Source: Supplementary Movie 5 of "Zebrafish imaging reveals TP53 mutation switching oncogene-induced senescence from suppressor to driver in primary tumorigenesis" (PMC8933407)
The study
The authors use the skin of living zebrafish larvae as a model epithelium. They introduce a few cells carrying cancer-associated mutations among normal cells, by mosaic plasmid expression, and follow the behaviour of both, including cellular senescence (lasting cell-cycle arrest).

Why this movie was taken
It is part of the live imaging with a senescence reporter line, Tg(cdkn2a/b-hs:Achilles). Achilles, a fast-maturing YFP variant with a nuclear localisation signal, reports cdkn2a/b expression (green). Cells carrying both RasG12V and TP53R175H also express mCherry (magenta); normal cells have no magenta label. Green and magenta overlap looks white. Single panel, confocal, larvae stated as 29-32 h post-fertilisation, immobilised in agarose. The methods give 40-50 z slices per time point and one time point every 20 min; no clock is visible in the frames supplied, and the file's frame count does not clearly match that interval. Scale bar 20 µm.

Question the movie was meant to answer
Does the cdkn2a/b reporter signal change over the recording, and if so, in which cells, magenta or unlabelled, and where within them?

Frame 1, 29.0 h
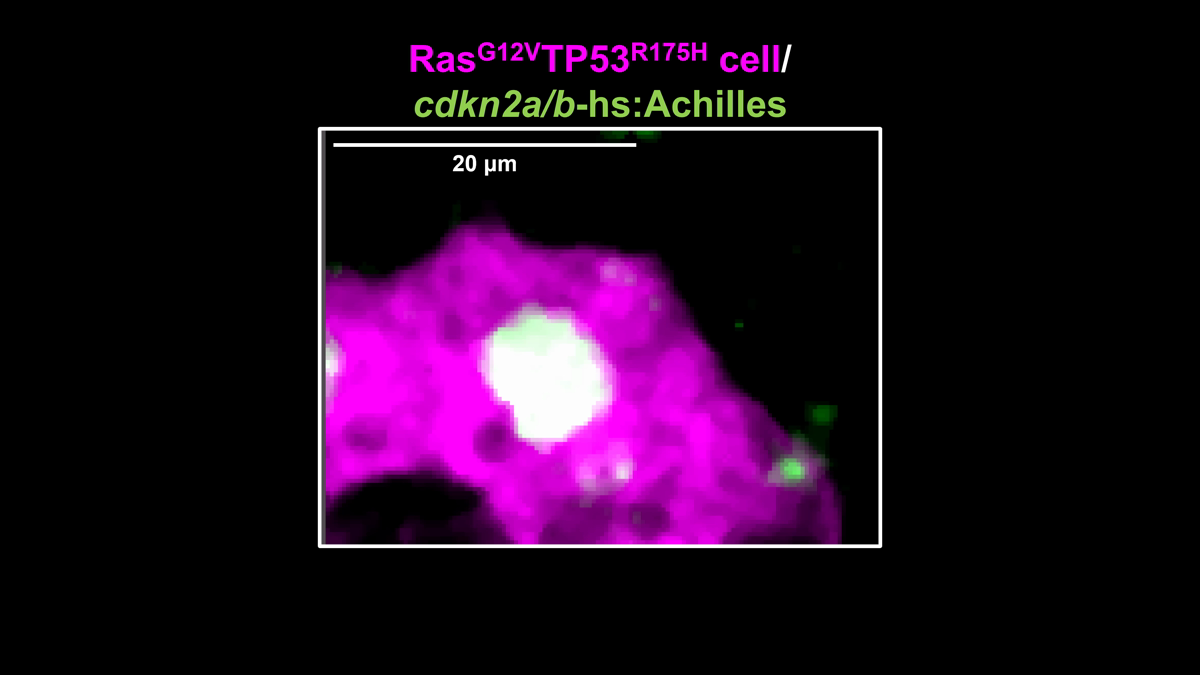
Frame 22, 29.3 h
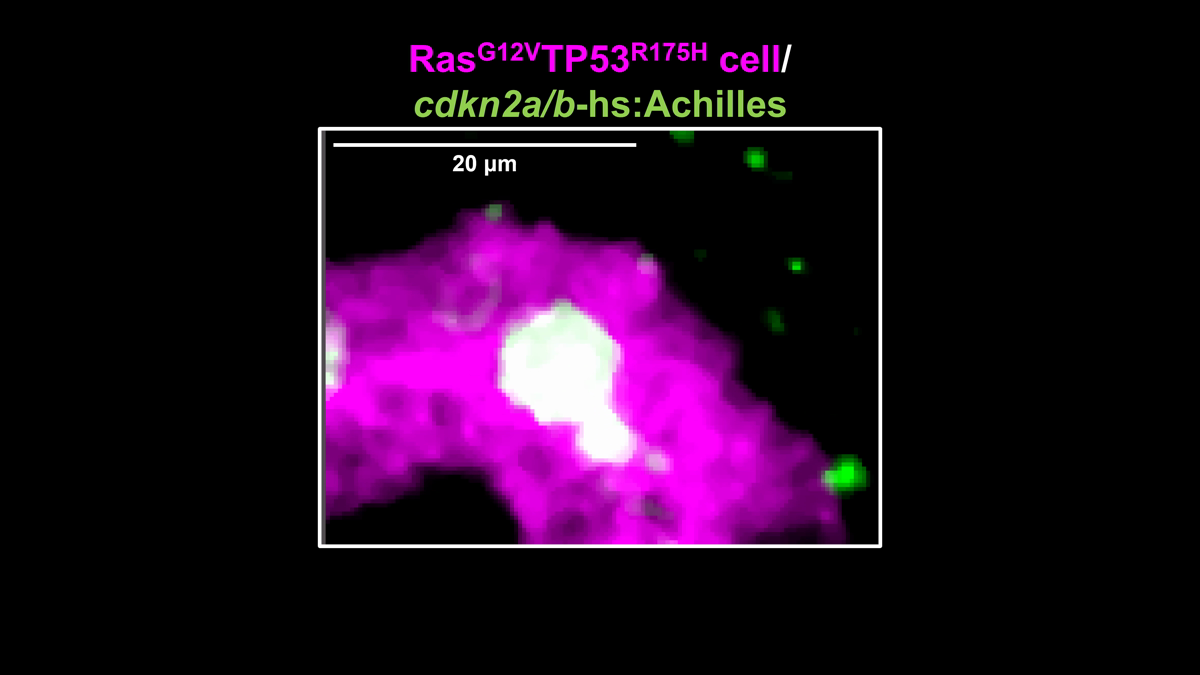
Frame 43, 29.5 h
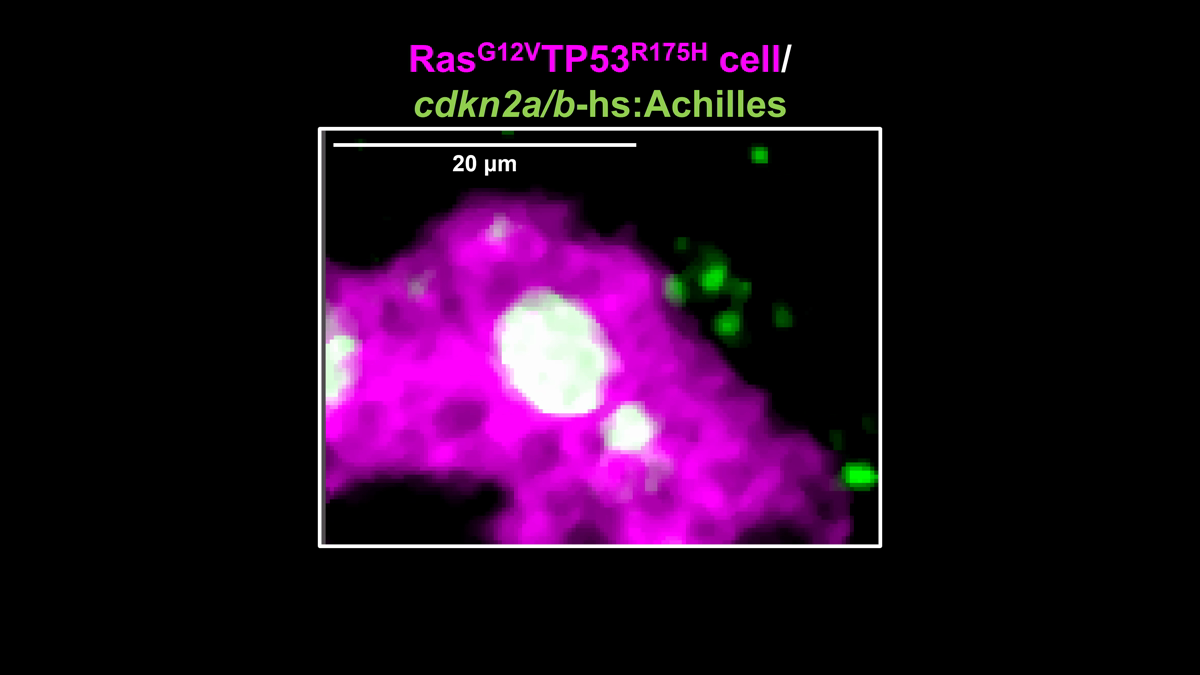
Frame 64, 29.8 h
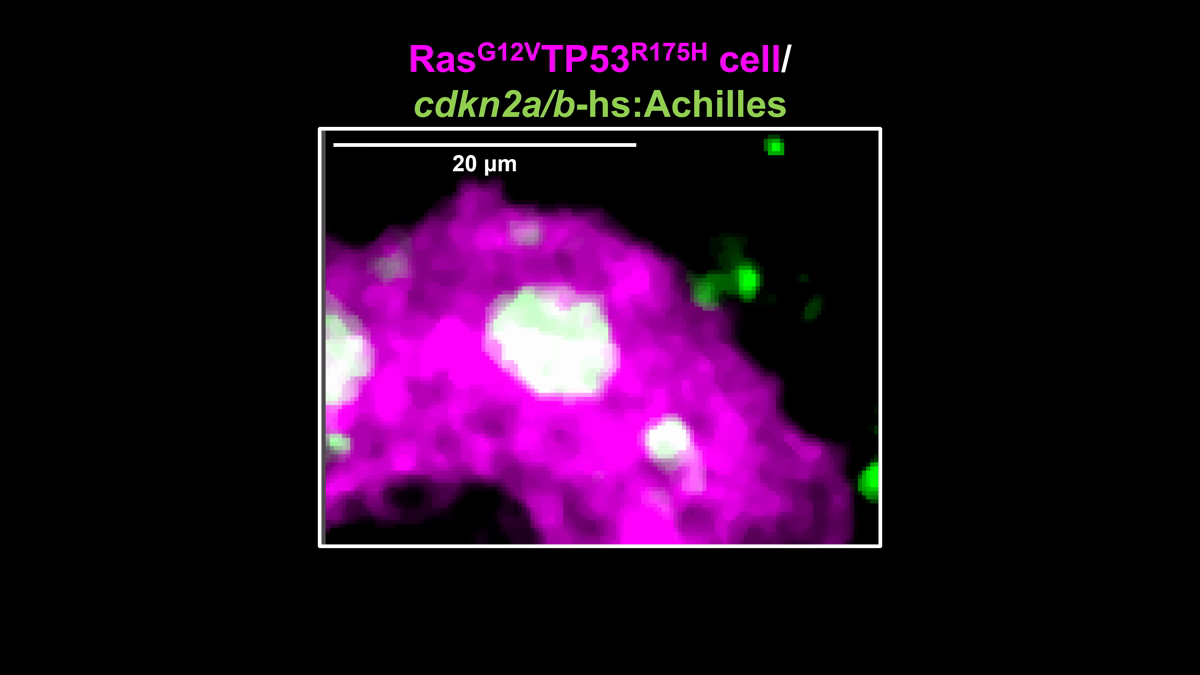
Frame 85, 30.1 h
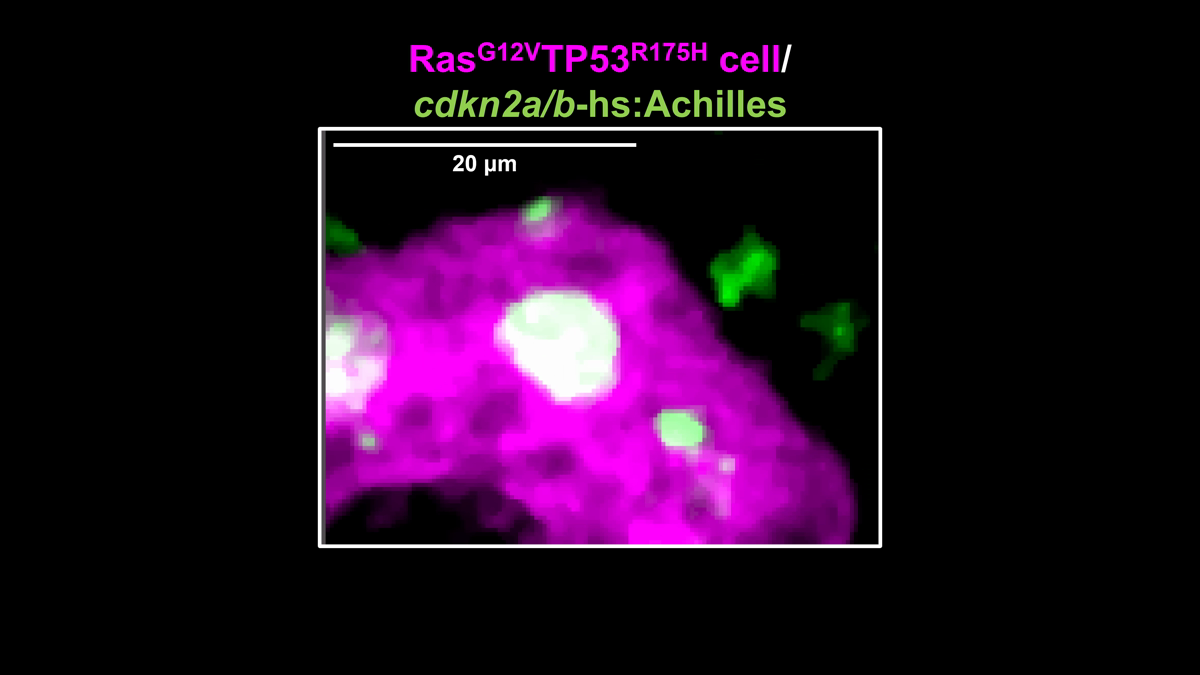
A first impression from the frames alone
The outside body starts as separate puncta, one touching the mutant margin and carrying mCherry, and detaches only after they join. Seen: nothing clear lies in this patch at 29.3 h. At 29.5 h there are several 1-2 µm puncta, the innermost touching the mutant margin with some mCherry. At 29.8 h two spots are joined by a bridge, the inner one still pale and at the margin. At 30.1 h there is one mCherry-free body separated from the margin. Known: a soluble nuclear-targeted reporter usually fills a nucleus rather diffusely, although the notes cite another recording of this line where a mutant nucleus first looks speckled. Inference: the order (mixed spot at margin, bridge, detached body) fits shedding of reporter-bearing material from the mutant cell, or its collection by a phagocyte, as well as it fits a neighbour's nucleus switching on. If the material was transferred, Achilles outside the mutant cell would not report cdkn2a/b activity in the neighbour, which bears directly on the movie's question.

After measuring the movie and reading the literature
Green specks gather beside a mutant cell
In one recording, green specks beside a cancer-prone fish skin cell gather into one clump; the magenta at the touching speck is no more than that cell's own edge would give, and one movie without a nuclear label cannot say whether the clump is a neighbour's nucleus, non-specific fluorescence or gathered debris.

What cannot be tested comes first: this movie has no nuclear, immune or membrane label and no reporter-negative control, so the identity of the green body is unknown. Everything below concerns one body beside one mutant cell.

The sequence is real. The file holds 11 images, taken every 20 min. Outside green in the patch rises from 319 to 1704 in one step, then to about 2800-3100. At a middle threshold four pieces become one; at a low threshold most are already joined. The patch was not wholly empty before: puncta lay within a few micrometres.

The two details suggesting shedding do not hold up. The touching punctum is pale because it overlies the cell's edge: against control spots at the same distance along the margin its mCherry is ordinary in one image (70th percentile of 145) and low in the other (below all 125). The test would miss a small excess in the second image, and one narrow band there did show more red, 16 against 8. Detachment is slight: the body's near edge is about 0.3 um from the margin, roughly one native pixel, and later overlaps it. Transfer is unsupported, not disproved.

Movie 4 is the only testable comparison. Three bright bodies are there before its mutant nucleus is detectable, and the authors mark bodies of this kind as non-specific fluorescence. In one event, two spots at the margin become one bridged object, followed by a body outside without mCherry (continuity inferred). The Movie 5 body fits their size range, 5.2-29 um2.

One measurement goes against calling it non-specific. The Movie 5 body is present in nine of nine images, grows more than fourfold, then holds, and moves more slowly than most Movie 4 bodies. That favours the authors' reading in Supplementary Fig. 10e, a neighbour turning on cdkn2a/b. Fixed, DNA-stained neighbours in 10f also carry partial, speckled reporter, so a speckled start is not evidence against a nucleus.

Apoptotic bodies of similar size pass between dying zebrafish skin cells, and leukocytes fragment Ras-transformed skin cells; neither is shown here.

My judgement, inferred: non-specific material 40%, neighbour nucleus 38%, gathered debris 10%, mutant-derived transfer 7%, imaging effects 5%. The first two are effectively level. The puncta-to-body sequence is already printed in the source; what remains is a caution about this recording, not about the paper's separate fixed-tissue evidence for neighbour senescence.

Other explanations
(1) Neighbour nucleus switching on, the authors' reading, about 38%, effectively level with the lead. For: sustained rise and slower movement than Movie 4 bodies; speckled start also seen in Movie 4's mutant nucleus; in fixed tissue 3 arrowed, DNA-stained neighbours carry partial or speckled Achilles (Supp. Fig. 10f); fixed Fig. 5h,k data support neighbour senescence independently of this body. Against: no DNA marker in Movie 5; small irregular body versus a 32-57 um2 mutant nucleus, itself possibly swollen; it ends about 21 um from the mutant nucleus after starting at about 11 um (drift of each not separable). (2) Debris gathered by a phagocyte or epithelial cell, about 10%: puncta join, but no immune or membrane marker. (3) Shedding or transfer from the mutant cell, about 7%. For: adjacency; a bright fragment buds from the mutant nucleus in the same images; the single 16 vs 8 band. Against: 0 of 2 images show an mCherry excess over margin controls; outer puncta lack mCherry and appear at the same time as the inner one. Nuclear cargo without mCherry is not excluded. (4) Focus, projection or drift, about 5%: reduced, not removed, by 40-50 slices.

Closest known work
Nearest: PMC8933407 (source, opened): same puncta and body, read as neighbour reporter; non-specific bodies acknowledged in the sister movie. Left as new: only the margin mCherry control, the near-zero gap, and the side-by-side comparison with Movie 4, all n = 1 body. PMC6400930 (passages opened): dying zebrafish epithelial stem cells make 2.27 um apoptotic bodies, engulfed by neighbours; similar size, induced death, labelled source. PMC11578469 (passages opened): same system, 2.41 um vesicles, 4 dpf. PMC3001901 (passages opened): HRASG12V skin cells tethered to and fragmented by leukocytes; transformed-cell label present in debris, not found here. PMC12869639 (passages opened): senescent cultured cells release chromatin particles taken up by others; culture only.

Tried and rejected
MCherry in the inner punctum as evidence of origin: not above margin controls in 2 of 2 images, with the test blind to +20 grey levels in img3. Edge bulge at the punctum: margin irregular everywhere, sd 0.42-0.92 um. Clear separation: gap near one native pixel, reversing. Empty patch beforehand: nearby puncta exist. Speckled start as evidence against a nucleus: contradicted by checks. My first claim that shape, size and brightness cannot separate the body from non-specific ones: narrowed, since its time course and movement do differ. Movies 1-3 as controls: not possible.

